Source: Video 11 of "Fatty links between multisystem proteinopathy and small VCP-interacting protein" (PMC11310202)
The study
VCP is an ATPase directed to different parts of the cell by many co-factors; mutations in it cause multisystem proteinopathy. The authors study one co-factor, SVIP, in cultured cells, and test whether fatty acids are attached to its N-terminus and whether this affects where SVIP and VCP go and how cells fare.

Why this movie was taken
It is one of a set of live confocal movies of HEK293T cells transfected with tagged VCP and SVIP. The caption gives the disease variant R155H-VCP-GFP (green) with wild-type SVIP-mCherry (red); yellow or orange means green and red overlap. LysoTracker Deep Red, shown in cyan, marks lysosomes, also in untransfected cells. It is uncertain that the caption matches this file: a companion movie (Video 10) has the same VCP variant with G2A-SVIP, in which the predicted myristoylation site is replaced, and the files may have been swapped. Single merged panel, 60x objective, 37 °C. Per the methods, the captioned combination was imaged overnight and others the day after transfection. Frame interval and scale are not given.

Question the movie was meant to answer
Where are VCP and SVIP relative to each other and to lysosomes, and does the appearance of cells expressing them change over time?

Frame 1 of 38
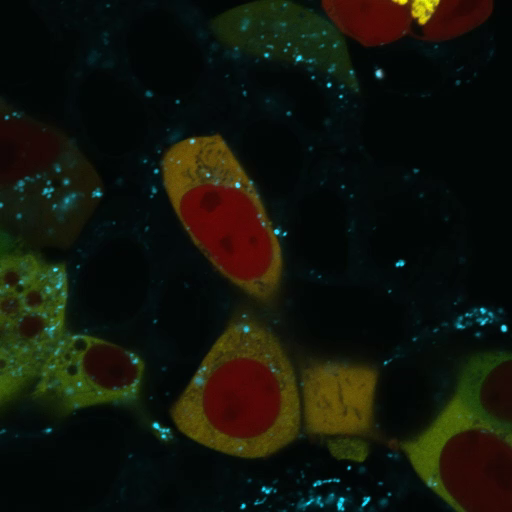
VCP works as a ring of six ATPase subunits that pulls proteins out of complexes and membranes, and co-factors such as SVIP direct where it acts. In other work, SVIP's myristoylated N-terminus anchors it to membranes, and overexpressed SVIP moves VCP to the plasma membrane, foci and vacuoles (PMC3164199). These HEK293T cells overexpress VCP-GFP, captioned as the disease variant R155H, with SVIP-mCherry, so the movie can test whether SVIP takes VCP to LysoTracker-marked lysosomes, and how the cells fare.

In most expressing cells, the two proteins are diffuse and share the cytoplasm, leaving unlabelled thread-like gaps that are probably mitochondria. SVIP also fills the nucleus, sparing likely nucleoli, while VCP is largely kept out. SVIP-mCherry is probably small enough to diffuse through nuclear pores, whereas a GFP-tagged VCP hexamer is not. Lysosomes appear as separate puncta, also in dark untransfected neighbours, without obvious VCP or SVIP coats. Such nuclear SVIP with diffuse VCP fits G2A-SVIP, which did not relocate VCP in HeLa cells (PMC3164199), so a file swap is likely, though one frame cannot prove it.

Cells already differ. One packs both proteins into a dense cluster beside its SVIP-filled nuclear profiles. Another area of VCP-rich cytoplasm holds vacuoles and several round SVIP-containing bodies, possibly nuclear fragments, suggesting stress. A single frame cannot show whether these states are progressing.

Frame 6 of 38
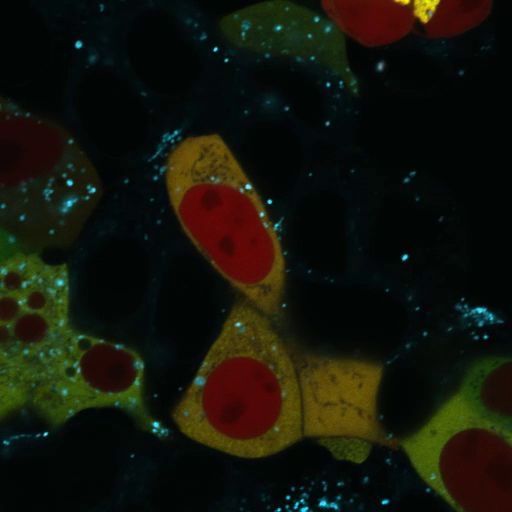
Over these frames the lysosomes move while VCP and SVIP keep their places, so lysosomal traffic is active without either protein visibly following it. In the untransfected cell beside the upper end of the elongated expressing cell, scattered LysoTracker puncta gather into an elongated group, probably through motor-driven transport along microtubules, although some may have come into focus. Lysosomes inside expressing cells also change position, yet neither protein forms obvious coats on them. Nuclear SVIP and cytoplasmic VCP stay separated, which favours a stable, soluble SVIP pool over slow recruitment to membranes.

In the VCP-rich cytoplasm, the round SVIP bodies persist and several show larger, clearer profiles. Like intact nuclei they hold SVIP and largely exclude VCP, which strengthens the nuclear-fragment or micronucleus reading. Mitochondria-like gaps in another cell also look clearer and more connected, so a slight focal shift could explain part of the apparent growth. The dense VCP–SVIP cluster persists, and no cell visibly rounds up or dies.

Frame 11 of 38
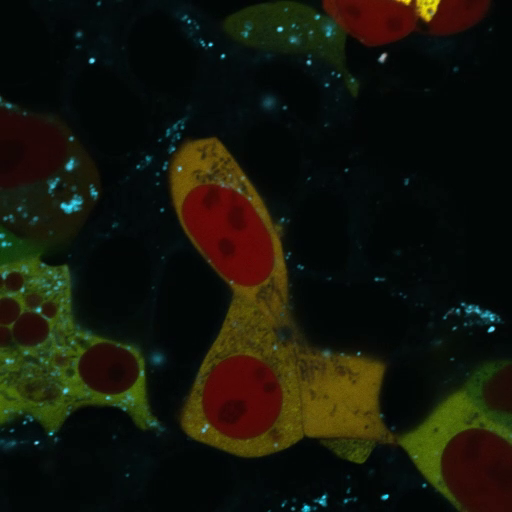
The central expressing cells come together over these frames. The gap between the elongated cell and the rounder cell below it closes, and a strand of the elongated cell's smooth cytoplasm then runs past the lower cell toward the block-shaped cytoplasm. Block and elongated cell share a similar SVIP-to-VCP balance, distinct from the lower cell's, and the block has shown no nucleus, so it is probably a lobe of the elongated cell. Spreading could join them, or the optical section could be moving onto an existing link. Where they meet, a faint round compartment that excludes both proteins begins to show.

Lysosomes in the weakly expressing cell beside the VCP-rich one appear as a few bright clumps where puncta were scattered. Microtubule transport with tethering or fusion could gather them. However, LysoTracker signal in that cytoplasm rises by about half and clumps sharpen out of blurred glows, so some are coming into focus. They acquire no visible VCP or SVIP coat. In the untransfected cell, the gathered lysosomes string out again, so that grouping was transient.

SVIP stays nuclear. The visible part of the dense VCP–SVIP cluster shrinks by about a quarter, probably because its cell is moving out of the field. Nucleoli sharpen or appear in several nuclei at once, which points to a focal shift that may also explain the fading vacuoles and a newly visible small SVIP body in the VCP-rich cell. The lower central cell draws in one corner slightly, but no cell rounds up or dies.

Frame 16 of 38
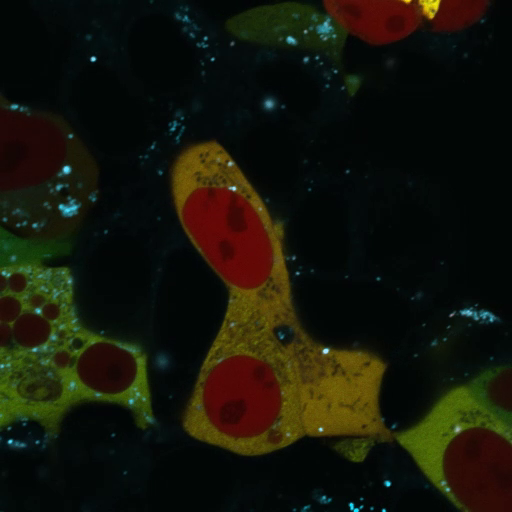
Lysosomes keep clustering, and in the weakly expressing cell beside the VCP-rich one a small group next to the nucleus becomes a single bright, round body, consistent with fusion or very tight packing. In the weak VCP-expressing cell at the top edge, scattered puncta also collect into clumps. Neither set gains a visible VCP or SVIP coat.

At the junction of the central expressing cells, a round compartment that excludes both proteins sharpens, with LysoTracker signal inside. It may be a swollen endolysosome or autophagic vacuole, but a pocket of neighbouring cell is also possible.

In the upper end of the elongated cell, the mitochondria-like gaps change from threads to small round profiles, while those in the adjoining block-shaped cytoplasm stay elongated. This could be local mitochondrial fragmentation, an early stress response, although threads cut end-on would look similar. Focus is still drifting, which probably explains the clearer small SVIP bodies and vacuole. Nuclear SVIP and cytoplasmic VCP are unchanged, and no cell dies.

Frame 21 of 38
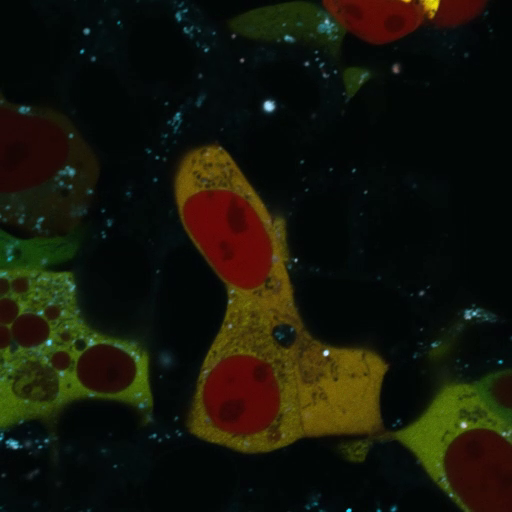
Lysosomes in the weakly expressing cell largely drop out of the section. The bright round body stays beside the nucleus until about frame 20, with smaller puncta gathering against it, and only then dims. The larger clump nearer the cell edge loosens and blurs. LysoTracker signal in this cytoplasm falls by about 70%, more than spreading alone should cause, so movement out of focus probably dominates and true dispersal is uncertain. The lysosomes still gain no visible VCP or SVIP coat.

A process with the lower central cell's granular cytoplasm lengthens along the elongated cell's flank, so that cell is probably extending over or under its neighbour. The round compartment between them widens slightly, and separate LysoTracker puncta sit inside a dim interior. This fits a pocket or engulfed piece of a neighbour at least as well as one swollen, acidic vacuole.

In the VCP-rich cell, the oval body below the SVIP bodies changes from a ring-like interior to a rounder, mottled profile containing patches of VCP. It could be an autophagic or vacuolar compartment being remodelled, or a different optical slice through a folded nucleus. The mitochondria-like gaps in the block-shaped cytoplasm rearrange into longer, curved threads, and threads reappear in the elongated cell, so progressive fragmentation is not supported. Nuclear SVIP and cytoplasmic VCP remain separate, and no cell rounds up or dies.

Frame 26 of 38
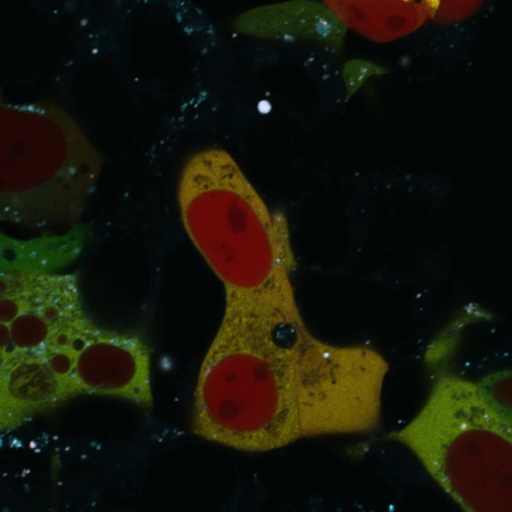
The cells reshape their edges over these frames while nuclear SVIP and cytoplasmic VCP stay separate. The small VCP-positive profile near the top edge spreads into a pointed process, the neighbour on the far side of the block-shaped cytoplasm shows a fuller arm, and the flap beneath that block shrinks and fades. Actin-driven extension and retraction probably account for this, though focal drift may contribute.

The dense VCP–SVIP cluster dwindles to a dim remnant at the field edge. Its cell is probably moving out of the field or section, because the nucleus beside the cluster recedes too. Diffuse VCP and SVIP meanwhile become visible beside the other nucleus, so some dispersal cannot be excluded.

Mitochondria-like gaps in the block-shaped cytoplasm go from long threads to short rods and dots, mostly by the last frame, while those in the elongated cell gather into patches. Fission is possible, but the earlier reversal argues against calling it progressive.

In the weakly expressing cell, the lysosome clumps fade to blurred remnants, and LysoTracker signal in that cytoplasm falls by roughly another three-quarters. The lysosomes are therefore probably leaving the optical section, not simply dispersing, while small unlabelled vacuoles come into view. No VCP or SVIP coats appear. The VCP-rich cell's mottled body persists with its internal folds shifting, so it is more than a momentary optical slice. No cell dies.

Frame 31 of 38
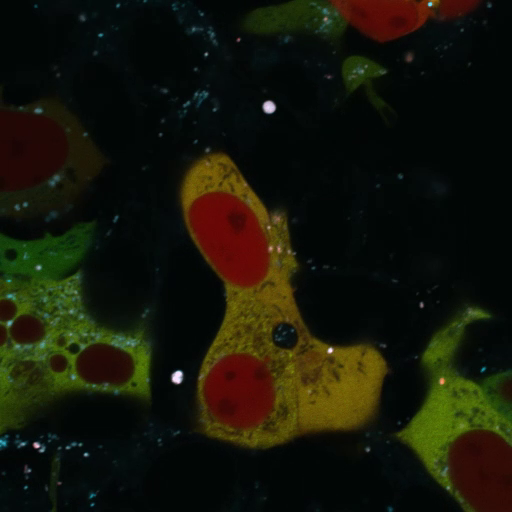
Many lysosome-like puncta now carry mCherry-channel signal, but this probably does not report SVIP. Several mixed LysoTracker–mCherry puncta line up across the elongated cell and the granular process on its flank, and a similar dot appears in the VCP-rich neighbour beyond the block-shaped cytoplasm and persists. Acid-resistant mCherry could accumulate in degradative compartments. However, puncta in untransfected cells have gained the same signal gradually since the start, with their mCherry-channel to LysoTracker ratio rising about threefold, from 0.2 to 0.6. LysoTracker fades while the mCherry channel brightens, so autofluorescence, dye conversion or bleed-through is the likelier cause. Most lysosomes still lack SVIP or VCP coats.

The small VCP-positive profile near the top edge gains a thin, forked process that becomes progressively clearer, consistent with actin-driven outgrowth, although it may partly be entering focus. Beneath the block, the flap has nearly vanished.

The VCP-rich cell's mottled body fades while a nearby SVIP body disappears and others shrink, as expected if the optical section is moving off them. Gaps in the elongated cell spread from patches into short threads, again arguing against progressive mitochondrial fragmentation. Nuclear SVIP and cytoplasmic VCP persist, and no cell dies.

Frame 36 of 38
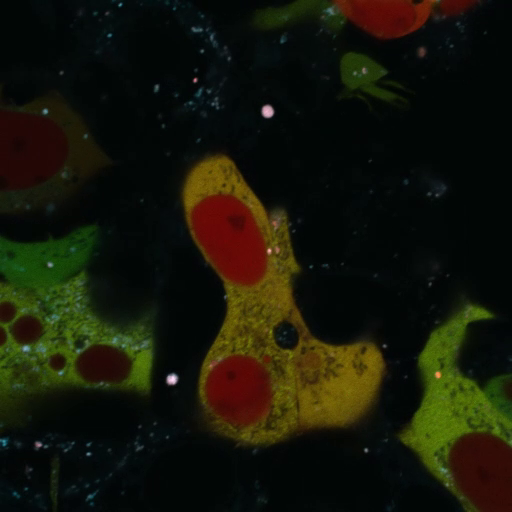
The cells keep remodelling their edges without changing where they hold VCP and SVIP. The small VCP-positive profile near the top edge turns its forked process into several fine branches, added gradually, as expected of actin-driven protrusion or of retraction fibres left by a withdrawing edge. The VCP-rich neighbour beyond the block-shaped cytoplasm broadens its arm.

In the block-shaped cytoplasm, the mitochondria-like gaps go from separate rods to denser, branched groups, again arguing against steady fragmentation. A round SVIP-enriched patch beside them becomes more distinct, and a small SVIP body separates into view next to the lower central cell's nucleus. This could be a nuclear bleb or micronucleus. However, that nucleus also shrinks in the image and loses nucleolar profiles while a vacuole in the VCP-rich cell fades, so the optical section is probably still shifting.

Fewer mixed LysoTracker–mCherry puncta remain along the elongated cell's flank. Puncta in untransfected cells keep their raised mCherry-channel signal, so these counts do not measure SVIP entering lysosomes. The LysoTracker-containing compartment persists, nuclei stay SVIP-filled and VCP-poor, and no cell dies.

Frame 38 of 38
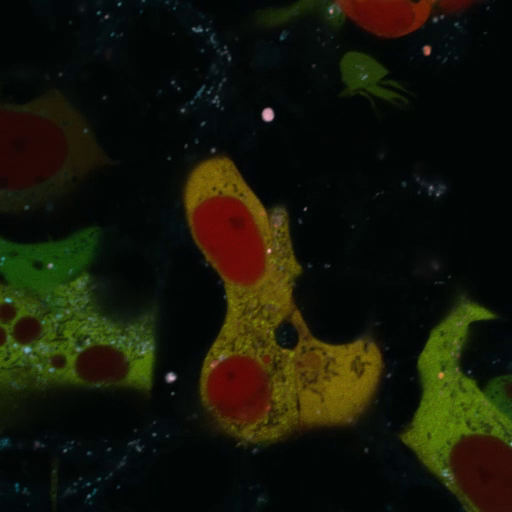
Over these last frames VCP and SVIP stay where they were, with SVIP filling the nuclei and VCP diffuse in the cytoplasm. VCP looks equally diffuse in the neighbour above the VCP-rich cell, which shows little SVIP, so co-expressed SVIP is not visibly redirecting it.

Organelles keep moving around these stable pools. Mitochondria-like gaps lengthen into clearer threads in the block-shaped cytoplasm and the VCP-rich cell, which fits motile, fusing mitochondria or a changed optical slice, and not steady fragmentation. An unlabelled vacuole appears in the SVIP-poor neighbour and persists, while the VCP-rich cell's smallest SVIP body shrinks and blurs, probably as it leaves focus.

Lysosomes still shift without VCP or SVIP coats, and the mixed puncta on the elongated cell's flank dwindle further. No cell dies. The movie thus supports a mostly soluble SVIP pool, as G2A-SVIP would give. In the companion file captioned as this VCP variant with G2A-SVIP, VCP instead lines cell surfaces and vesicle rims, as wild-type SVIP would promote. Wild-type VCP with G2A-SVIP looks much like the present cells, so the two files were probably swapped.

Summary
SVIP is a co-factor thought to steer the hexameric ATPase VCP, and in other work its lipid-modified N-terminus anchors it to membranes. Here SVIP-mCherry stays largely soluble. From frame 1 to 38 it fills the nucleus and shares the cytoplasm with VCP-GFP, which is mostly excluded from nuclei, probably because the tagged hexamer is too large to enter passively. Nuclear SVIP signal rises slightly, by roughly 10–20%, so the pool is not draining toward membranes. The exception is a dense VCP–SVIP cluster in one cell, large in frame 1, shrinking steadily and reduced to a dim remnant by frame 26.

Lysosomes move around these pools. In a weakly expressing cell they form bright clumps by frame 11, then fade and blur over frames 18–26, mostly because they leave the optical section. Mitochondria-like gaps switch between threads and short profiles without steady fragmentation.

Cells also remodel. The gap between the central cells closes by frame 11 and the block-shaped cytoplasm proves to be, probably, a lobe of the elongated cell. The lower central cell appears to extend along that neighbour by frames 11–38, and a small VCP-positive profile grows branches in frames 31–38. Focal drift complicates many changes, and even nuclear profiles shrink late. No cell visibly dies.

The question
Largely answered for location. VCP and SVIP overlap in the cytoplasm and in one dense cluster (frame 1), but separate at the nucleus throughout. Neither forms obvious coats on most lysosomes (frames 1–38). The mixed LysoTracker–mCherry puncta around frame 31 do not show SVIP reaching lysosomes: the same ratio rises from about 0.2 to 0.7 on puncta in untransfected cells, through LysoTracker fading and a brighter mCherry channel. Cell edges and organelles change, but no progressive toxicity is visible. Soluble, nuclear SVIP with diffuse VCP fits G2A-SVIP, which fails to relocate VCP in HeLa cells, whereas wild-type SVIP moves it to the plasma membrane, foci and vacuoles (PMC3164199). The companion file captioned G2A-SVIP shows just such surface and vesicle-rim VCP, and wild-type VCP with G2A-SVIP resembles this movie. The files were therefore probably swapped, though only the plasmid records could prove it. The unknown interval, small cell number and lack of an untagged comparison limit conclusions about cell health.

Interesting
First, the VCP-rich cell holds several round SVIP-filled bodies that largely exclude VCP, as its nucleus does (frames 1–38). They may be micronuclei or nuclear fragments; I am moderately sure. DNA and lamin staining would test this, and z-stacks would separate real size changes from drift.

Second, a round compartment excluding both proteins sits between the central cells (faint from frames 9–11, clear and wider in frames 21–38). It holds several separate LysoTracker puncta in a dim interior, so a pocket or engulfed piece of a neighbouring cell is somewhat likelier than a single swollen endolysosome or autophagic vacuole. Confidence is low; LAMP1, LC3 and membrane markers with z-stacks would help.

Third, the juxtanuclear VCP–SVIP cluster leaves view as its cell recedes past the field edge, while diffuse VCP and SVIP appear beside the other nucleus by frames 26–38. It may be an aggresome or a membrane-rich assembly that disperses, but movement out of the section or field is likelier. A similar dense cluster occurs in the companion movie with wild-type VCP and wild-type SVIP, so it is not specific to the disease variant or to G2A-SVIP. Wider z-stacks, FRAP, and staining for ubiquitin, p62, vimentin and membranes would distinguish these.

